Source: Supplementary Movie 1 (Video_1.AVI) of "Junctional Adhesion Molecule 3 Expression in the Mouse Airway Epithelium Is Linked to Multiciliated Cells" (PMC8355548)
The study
The authors examine where Jam3 is found in mouse airway epithelium and what happens when it is knocked down in mouse tracheal epithelial cells grown at an air-liquid interface, including tests of cilia structure and function.

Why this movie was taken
It illustrates a method for measuring cilia beating. Magnetic streptavidin beads are dropped on the apical surface of cultures differentiated for 14 days and filmed by light microscopy with a phone camera at 120 frames per second. A MATLAB app removes the background, recognises beads as regions of interest and tracks them in x and y; a Fourier transform gives the frequency. Left: colour close-up, the dark object presumably a bead. Right: black-and-white image, presumably the detected region. No fluorescent marker. The file has 500 frames; playback relative to real time, scale and condition (untreated, knockdown or drug) are not stated.

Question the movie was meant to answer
Can an attached bead be followed over time to report on cilia beating, and how does it behave?

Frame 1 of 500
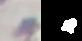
The cultured epithelium normally drives fluid across its surface with multiciliated cells, which by about two weeks at an air-liquid interface share the layer with secretory and basal cells. In other work, each multiciliated cell carries a few hundred motile cilia, in which ATP-powered dynein arms slide the axonemal microtubules past one another and bend the shaft in a power and a recovery stroke, around ten times a second or more when warm. Tight junctions, where Jam3 is known to reside, seal these cells together and separate the ciliated apical face from the rest of the membrane.

The cilia are too fine to see here, so a bead serves as their proxy. If it sticks to ciliary tips or surface glycoprotein, it should be carried back and forth at the beat frequency; if it is loose, it should drift with the flow, and if it sits on a non-ciliated cell, it should barely move.

At this moment the apical surface carries one dark, blurred, irregular body, probably a bead or small clump with some mucus or cell debris, and the detection step isolates it as a single lobed region. Neither attachment nor beating can be judged from one frame, and the condition of the culture is unknown.

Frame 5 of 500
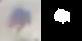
The bead is carried about three-quarters of its own width along one nearly straight diagonal path. It starts slowly, is fastest over the middle two steps and has slowed again by the last. That is what a stroke of attached cilia would look like if the series began near a turning point. If each frame is one 120 fps exposure, the sweep takes about 33 ms, close to half a beat at the 10–15 Hz typical of airway cilia. In that reading, dynein-driven sliding bends many axonemes together and they drag the bead with their tips.

The bead's outline also goes from lobed to compact, so the load probably tilts or turns as it is carried, though blur and thresholding could add to this.

One-way motion does not yet distinguish beating from a loose bead drifting in the flow; a return would. A dark body at the field edge seems to shift the same way, so neighbouring cilia moving in step, or motion of the whole view, also remain possible.

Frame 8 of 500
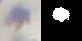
The bead slows almost to a stop, as cilia carrying it would make it do near the end of a stroke. Its position shifts only about a tenth of its width between frames 5 and 6, then hardly at all to frame 8, and it has not yet clearly started back. In such a pause, probably, dynein activity is switching between opposite sides of the axonemes, so net sliding and tip speed fall to zero before the bend reverses. A loose bead carried by steady flow should have kept moving, so the stop favours attachment, though a bead snagging in mucus would also halt.

The load's detected outline becomes rounder without travelling, which could be a small tilt or just its blurred edge crossing the threshold.

The detected outline is identical in frames 6 and 7, but the colour view still changes slightly, so this may simply be the pause rather than a repeated exposure. Only a return would show a beat.

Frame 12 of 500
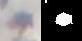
The bead leaves its pause and appears to start back, as expected if attached cilia have switched bending direction. It barely moves to frame 9, creeps through frames 10 and 11, then makes its largest step into frame 12, covering about a third of its width in all. At this scale water's viscosity swamps inertia, so the bead can neither coast nor rebound on its own. Its gradual acceleration therefore probably tracks force building as dyneins on the opposite side of the axonemes take over the sliding.

Steady one-way flow or a permanent snag now fits poorly, although stretched mucus recoiling could also pull it back. The path is still too short to tell the power stroke from the recovery stroke.

The dark body at the field edge comes further into view in the same direction. Neighbouring cilia may be beating nearly in phase, or mucus may couple the two loads, but movement of the whole culture or camera is not excluded.

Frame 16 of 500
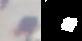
Cilia carrying the bead now appear to finish the return stroke, so this looks like one full back-and-forth beat. The bead moves fastest between frames 13 and 14, slows into frame 15, then stops or edges back very slightly by frame 16. With the start seen earlier, it has retraced roughly the distance it first travelled. Reversal at both ends fits dyneins on opposite sides of the axonemes taking turns, and makes a one-off mucus recoil less likely.

If the series began near a turning point and every frame is a 120 fps exposure, one cycle takes about 14 frames, or 8–9 Hz; repeated frames would alter that. The return looks slower than the outward leg, a weak hint that the latter was the power stroke.

The body at the field edge shifts much less than the bead, weakening whole-view motion and my earlier suggestion of linked loads. Material trailing beneath the bead moves with it, probably tethered mucus or debris.

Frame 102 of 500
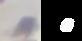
The cilia have kept beating under the same load: the bead is still attached and swings over the same stretch of surface, about 0.7 of its own width. In the latest cycle it leaves home at frame 88, sweeps out fastest between frames 89 and 91, pauses around frames 93–96, then returns more slowly and is home at frame 102. It has come home about every 14.5 frames since frame 15, or just over 8 Hz if every frame is a separate 120 fps exposure. Such persistence points to a continuing ATP-powered motor rather than recoil.

The return path lies to one side of the outward path, by about a fifth of a bead width. A narrow loop fits cilia whose recovery stroke differs from their power stroke, although bead tilt and a changing outline may contribute.

The neighbouring body has a slower rhythm of its own: it has come into view about every 20 frames, near 6 Hz on the same clock. It was visible at the bead's near turn in frame 16 but peaks at the far turn in this beat. One shared movement of the view cannot give two rates, so it probably rides on separately beating cilia.

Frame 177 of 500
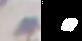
The cilia hold their rhythm and stroke shape under the load, so attachment and motor activity have not visibly weakened. Five beats have passed since frame 102, and the latest, frame 161 to 176, takes about 15 frames, or 8 Hz if every frame is a separate 120 fps exposure.

The bead again travels about 0.8 of its width, fastest just after leaving home. It lingers at the far turn around frames 168–169, then builds up speed late, peaking around frames 174–175. In this beat the return ends almost as fast as the outward sweep, so the two legs differ more in when speed builds than in its peak. The return again lies to one side, by up to about a fifth of its width. Repetition of this loop makes random wobble less likely and fits cilia bending differently in power and recovery strokes, probably through ordered dynein switching.

The neighbouring body has come into view only four times during these five beats, still about every 20 frames. It now peaks as the bead comes home and is far more visible at frame 177 than at 162. Its cilia are therefore not beating one-for-one with the bead's.

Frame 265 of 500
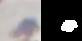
The cilia under the bead have kept their rhythm and attachment through six more beats since frame 177. The latest runs from frame 251 to 266, again about 15 frames, or 8 Hz if frames are separate 120 fps exposures, over about 0.7 of a bead width. One beat, around frames 221–236, fell to about 0.6 and then recovered, so stroke length varies a little, but dynein output and bead grip show no lasting decline.

The bead leaves fastest between frames 252 and 254, lingers around 257–259, then speeds up on the way home until about 264, at about four-fifths of its outward peak speed and about a fifth of its width to one side. The far turn is a long pause while the near turn is quick. The repeated loop fits different bends in the two strokes, but which is the power stroke remains open.

The neighbouring body now peaks as the bead leaves and fades during its return, whereas it peaked during the return in the beat ending at frame 177. Its timing against the bead keeps shifting because it still cycles about every 20 frames. That supports separately timed cilia, probably on another cell or patch, although its own attachment is uncertain.

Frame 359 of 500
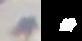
The cilia are still driving the same load with the same stroke. The latest beat, frame 343 to 358, again takes about 15 frames, or 8 Hz if frames are separate 120 fps exposures, over about two-thirds of a bead width. Across roughly three seconds on that clock, neither dynein output nor bead grip visibly fails.

The return now shows its build-up: the bead lingers at frames 348–351, creeps away, and is fastest between 355 and 357, at only about 70% of its outward peak, before stopping at home. Its path again lies about a fifth of a width to one side, so the loop keeps the same sense from beat to beat, as expected if dynein switching repeats in a fixed order.

The neighbouring body now peaks around the far turn and early return. It has come into view five times during these six beats of the bead, every 18–21 frames, so its cilia probably beat at about 6 Hz, a quarter slower than the bead's. The detector catches specks of it, which could contaminate the bead's trace if not excluded.

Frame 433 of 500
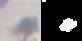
The cilia under the bead keep their rhythm but have shortened their stroke. Over the last four beats, from about frame 373, the bead travels just over half its width instead of about 0.7, mainly because it stops short on the home side. The period stays near 15 frames, or 8 Hz if frames are separate 120 fps exposures, with five beats since frame 358. Amplitude can therefore fall without the dynein cycle slowing, perhaps because bending weakens, fewer cilia grip the load or it tilts.

In the latest beat the bead goes out fastest around frames 420–422, turns near 424–425, and takes longer to come home, at about two-thirds of its outward peak speed. The side-to-side gap between the legs has closed in the last two beats, so the loop is not fixed; the power and recovery strokes may vary, or changing bead tilt and outline may hide their separation.

The neighbouring body now peaks late in the return and near home. It still comes into view about every 20 frames, with no change while the bead's stroke shortens, which argues against tight coupling and against a change affecting the whole view.

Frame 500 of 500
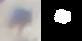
The cilia recover their full stroke and work to the end of the record, where they are caught starting another. Since frame 433 the bead again travels 0.7 to 0.75 of its width, so the shortening was temporary. It lingers near its far turn around frames 487–491, speeds up on the way home to reach it about frame 496, then leaves at once, fastest between 498 and 500. The latest beat takes 16 frames. From frame 15 to 496 there are 32 beats, a mean of 15 frames or 8 Hz if frames are separate 120 fps exposures. Mouse tracheal cilia in other work average 12.6 Hz at room temperature (PMC4199259), so the load may slow these, but temperature and condition are unknown.

The loop has reopened by a quarter to a third of a width, so its near-absence at frame 433 was temporary, probably variation in stroke or bead tilt.

The neighbouring body now peaks around the far turn and early return. Over the record it comes into view 25 times, every 19.8 frames on average, with little scatter. Its cilia thus probably beat regularly at about 6 Hz, a quarter slower than the bead's.

The bead thus reports a rhythm, but not the culture's condition or the cilia's full bending shape.

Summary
Multiciliated airway cells move fluid when axonemal dyneins slide microtubules and bend many cilia in repeated strokes. The cilia are unresolved here, so the bead reports their motion. It went out by frame 5, paused around frames 6–8, and was back by frame 15. This reversal fits attached cilia better than drift or a permanent snag. The same excursion occurs 33 times, with another starting at frame 500. Beats average 15.0 frames, or 8 Hz if each frame is a separate 120 fps exposure, so the record would span about 4.2 s. The bead usually moved 0.7–0.8 of its width. Its stroke shortened to just over half a width for four beats (frames 373–433), then recovered, so neither motor activity nor anchorage visibly failed for good. Outward movement usually peaked soon after departure; after a pause at the far turn, the return built up late and was slower in 27 of 32 beats, followed at once by the next departure. In beads on single tracheal cilia a fast effective stroke is likewise followed by a slow drift and then recovery (PMC6197291), so the outward leg may be the power stroke, but this is not shown. Culture condition and the beat frequency of unloaded cilia remain unknown.

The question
The movie clearly shows that one dark object, presumably an attached bead, can be followed throughout. Frames 1–16 show a full out-and-back cycle, later frames show regular returns home, and frame 500 a new departure. The movie answers only partly whether the bead reports ciliary beating. The rhythm and reversals fit, and a neighbouring body with a different rhythm rules out shaking of the whole view as the cause, but cilia are not visible and no stopped-cilia control is shown. Frequency in hertz depends on the unstated playback timing. One bead cannot establish tissue-wide beating or any effect of Jam3.

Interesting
First, the neighbouring body keeps its own steady cycle of 19.8 frames, about 6 Hz on the same clock, against the bead's 8 Hz. It therefore slips by one full cycle about every 62 frames, so the two are not locked one-to-one. Cilia on separate cells or patches, or under different loads, could explain this. Confidence is high in the two rates, but low to moderate in the cause, because the body's attachment is unproven and it is only partly in view. Tracking many beads, with mucus washed off or fluid viscosity changed, would test coupling.

Second, the return runs beside the outward path, usually by a tenth to a third of a bead width and in the same sense, but nearly retraces it in the two beats before frame 433, when the stroke is also short. Power and recovery bends may differ variably, or the grip may shift; confidence is moderate because the bead may tilt. High-speed side views of cilia and bead together could test this.

Third, the bead's cycle lengthens by about 4%, from 14.7 frames in the first half to 15.3 in the second, while the neighbour's does not change. A change in camera rate is therefore unlikely, and dynein output, load or grip may have changed. Confidence in the slowing is moderate, in its cause low. Longer timestamped records with different bead sizes, compared with unloaded cilia, would separate these causes.

